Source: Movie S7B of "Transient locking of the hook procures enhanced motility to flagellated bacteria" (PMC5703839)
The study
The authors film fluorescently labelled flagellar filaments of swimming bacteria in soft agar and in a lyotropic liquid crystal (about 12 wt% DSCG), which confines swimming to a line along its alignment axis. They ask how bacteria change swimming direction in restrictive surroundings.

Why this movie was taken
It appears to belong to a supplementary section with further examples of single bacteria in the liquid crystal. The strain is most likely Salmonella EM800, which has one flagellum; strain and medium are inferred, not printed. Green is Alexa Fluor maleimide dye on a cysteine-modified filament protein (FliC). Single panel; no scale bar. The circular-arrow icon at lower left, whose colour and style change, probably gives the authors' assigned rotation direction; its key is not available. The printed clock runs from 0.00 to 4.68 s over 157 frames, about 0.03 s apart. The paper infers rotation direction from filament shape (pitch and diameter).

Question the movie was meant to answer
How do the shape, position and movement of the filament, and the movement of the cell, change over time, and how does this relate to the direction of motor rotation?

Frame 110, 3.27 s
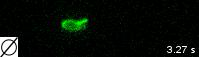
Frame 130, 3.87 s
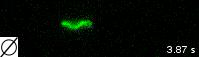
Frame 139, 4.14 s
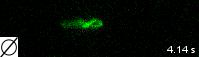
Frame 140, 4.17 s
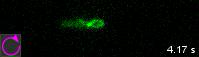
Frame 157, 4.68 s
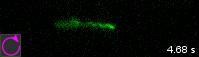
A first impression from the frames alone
The travelling hairpin bend may mark the boundary between two FliC packings. The frames show a bend leaving the base side, running to the tip by about 4.4 s, and a filament with about half its former wave spacing from 4.44 s. Established knowledge: segments of opposite handedness in one flagellar filament meet at a kink, and conversion under clockwise torque starts near the motor. Inference: the bend could be that kink, made sharper by the confining medium, so that folding and conversion are one process. This would explain why the bend travels from base to tip and why little spin reaches the outer filament. Against it, the filament still looks like one long arc at 4.41 s, so conversion may only have finished after it unfolded. A purely elastic hairpin or a short coiled segment is the main alternative.

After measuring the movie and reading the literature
Flagellum folds over, then emerges in tighter coil
In one filmed bacterium the single flagellum folds into a hairpin that runs from base to tip and comes out with a wave about half as long, but whether the hairpin is the border between the two shapes could not be seen, and another cell folded fully and came out unchanged.

Whether the hairpin bend is the boundary between two filament forms cannot be settled here: before about frame 143 the cell body hides the limbs, and the one indirect test came out against it.

The description itself is right, for one event in one cell. A single labelled flagellum trails a bacterium in a liquid crystal, stops, is drawn over the body and comes out on the same side. The kymograph shows the fold leaving the body from about frame 118 and reaching the tip at frames 146-148, the tip moving 1.84-1.94 times as fast as the fold. A hairpin of constant length would give 2; a boundary in the bend about 2.15. Spacing falls from 17 px to about 9 px at frames 150-157, near curly 1 if 17 px is the paper's normal pitch.

When does the form change? At frame 145 the base-side limb cannot be told from a normal one (0.78 px amplitude, run minimum 0.64). At frame 146, with the tip still hooked, the long wave is almost gone (0.07 px against 1.08 +/- 0.17 in 26 earlier frames). It stays below the earlier minimum in 10 of 10 later frames, while the short wave is above its earlier maximum in only 6 of 10. So the long arc at 4.41 s is probably not a normal filament, but conversion late in the unfolding fits as well as a travelling front.

Two other folding events were measured. In S2A the free limb keeps a normal half-wave, the base-side limb is smooth, and the long wave is gone on unfolding. In S7A the filament folds through a whole turn and emerges with its 17-20 px spacing, although a brief conversion and return is possible. In S7B too, the first fold formed while the free filament was normal. A hairpin therefore need not leave a converted filament.

The source paper holds most of this. For complete reversals it says the base converts while the distal part winds up behind the bend, and draws it. It discusses the junction-bend idea and rejects it as the driver; 65 of 146 switches convert without reorientation. The supplement counts S7B with the incomplete reversals and does not mention its short wave. Elsewhere, E. coli without motor switching reverse with normal filaments.

The likeliest account is a motor-driven elastic hairpin with conversion behind or soon after it. The motor's role and handedness are untested. What is left is small: one full turn ended in a short-wave filament.

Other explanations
1. The bend is the boundary and conversion causes folding (finding as written), about 7%. For: S2A; frame 146. Against: S7A event; paper's 65 of 146 switches convert without reorientation; tip/fold ratio.
2. Motor-driven fold whose bend happens to carry the boundary, about 18%, a narrower form of the best explanation and inside its 60%. Against: with axial lengths 47 and 41 px a boundary in the bend predicts a ratio of about 2.15, above the upper limit in 12 of 12 settings. This test is weak: limb shapes, base position and hairpin height are uncertain.
3. Purely elastic hairpin, conversion only at the end or after unfolding, about 25%. For: frame 145 within run range, ratio near or below 2, short wave clear only from about frame 150, S7A. Against: loss of the long wave at frame 146 with the tip still hooked; stretching or wave orientation could mimic that.
4. Short coiled segment at the tip, about 5%. Against: two continuous trajectories and a progressively opening hook.
5. Overlap or focus artefact, under 3%. Against: continuous motion over many frames.

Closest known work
Nearest: PMC5703839 (opened, source). Same: strain, medium, fold, base-first conversion in case A, junction-bend idea discussed. Differs: does not describe conversion in the full turn of S7B.
PMC7326100 (passages opened): cheY-deleted E. coli reverse by rolling filaments along the body, always in normal form. Same: reorientation without conversion. Differs: bundles in swarms, no single-filament hairpin.
PMC7522084 (passages opened): E. coli FliC(N87K) filament stays curly, cells go forward and backward and do not spread in structured surroundings. No hairpin passage found in what was read.
PMC6299084: listing only. Turner 2000, Darnton 2007 and Kuhn 2017 were not opened; known through the source paper and general knowledge.
Left as new: only that one listed full turn ends in a short-wave filament.

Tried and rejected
Tip/fold ratio: S7B 1.84-1.94, below the roughly 2.15 expected for a boundary in the bend, and below 2 even at the upper limit in 6 of 12 settings, so simple constant-length motion is also only approximate. S2A gave 2.05, but its axial length hardly changes (31-34 px before, 28-33 after), so it cannot calibrate the test.
Spacing fits at frames 141-145: base-side limb 6-19 px, fits meaningless or indecisive; frame 145 amplitude 0.78, within run range.
S2A short wave: 6.5-7 px at frames 45-49, then scattered 7-25.5 px, so curly spacing not confirmed by me.
First S2A and S7A fits spoiled by clock and icon, replaced in a check.
S4A spacing not measured; it is not used as a control. S2B not used.

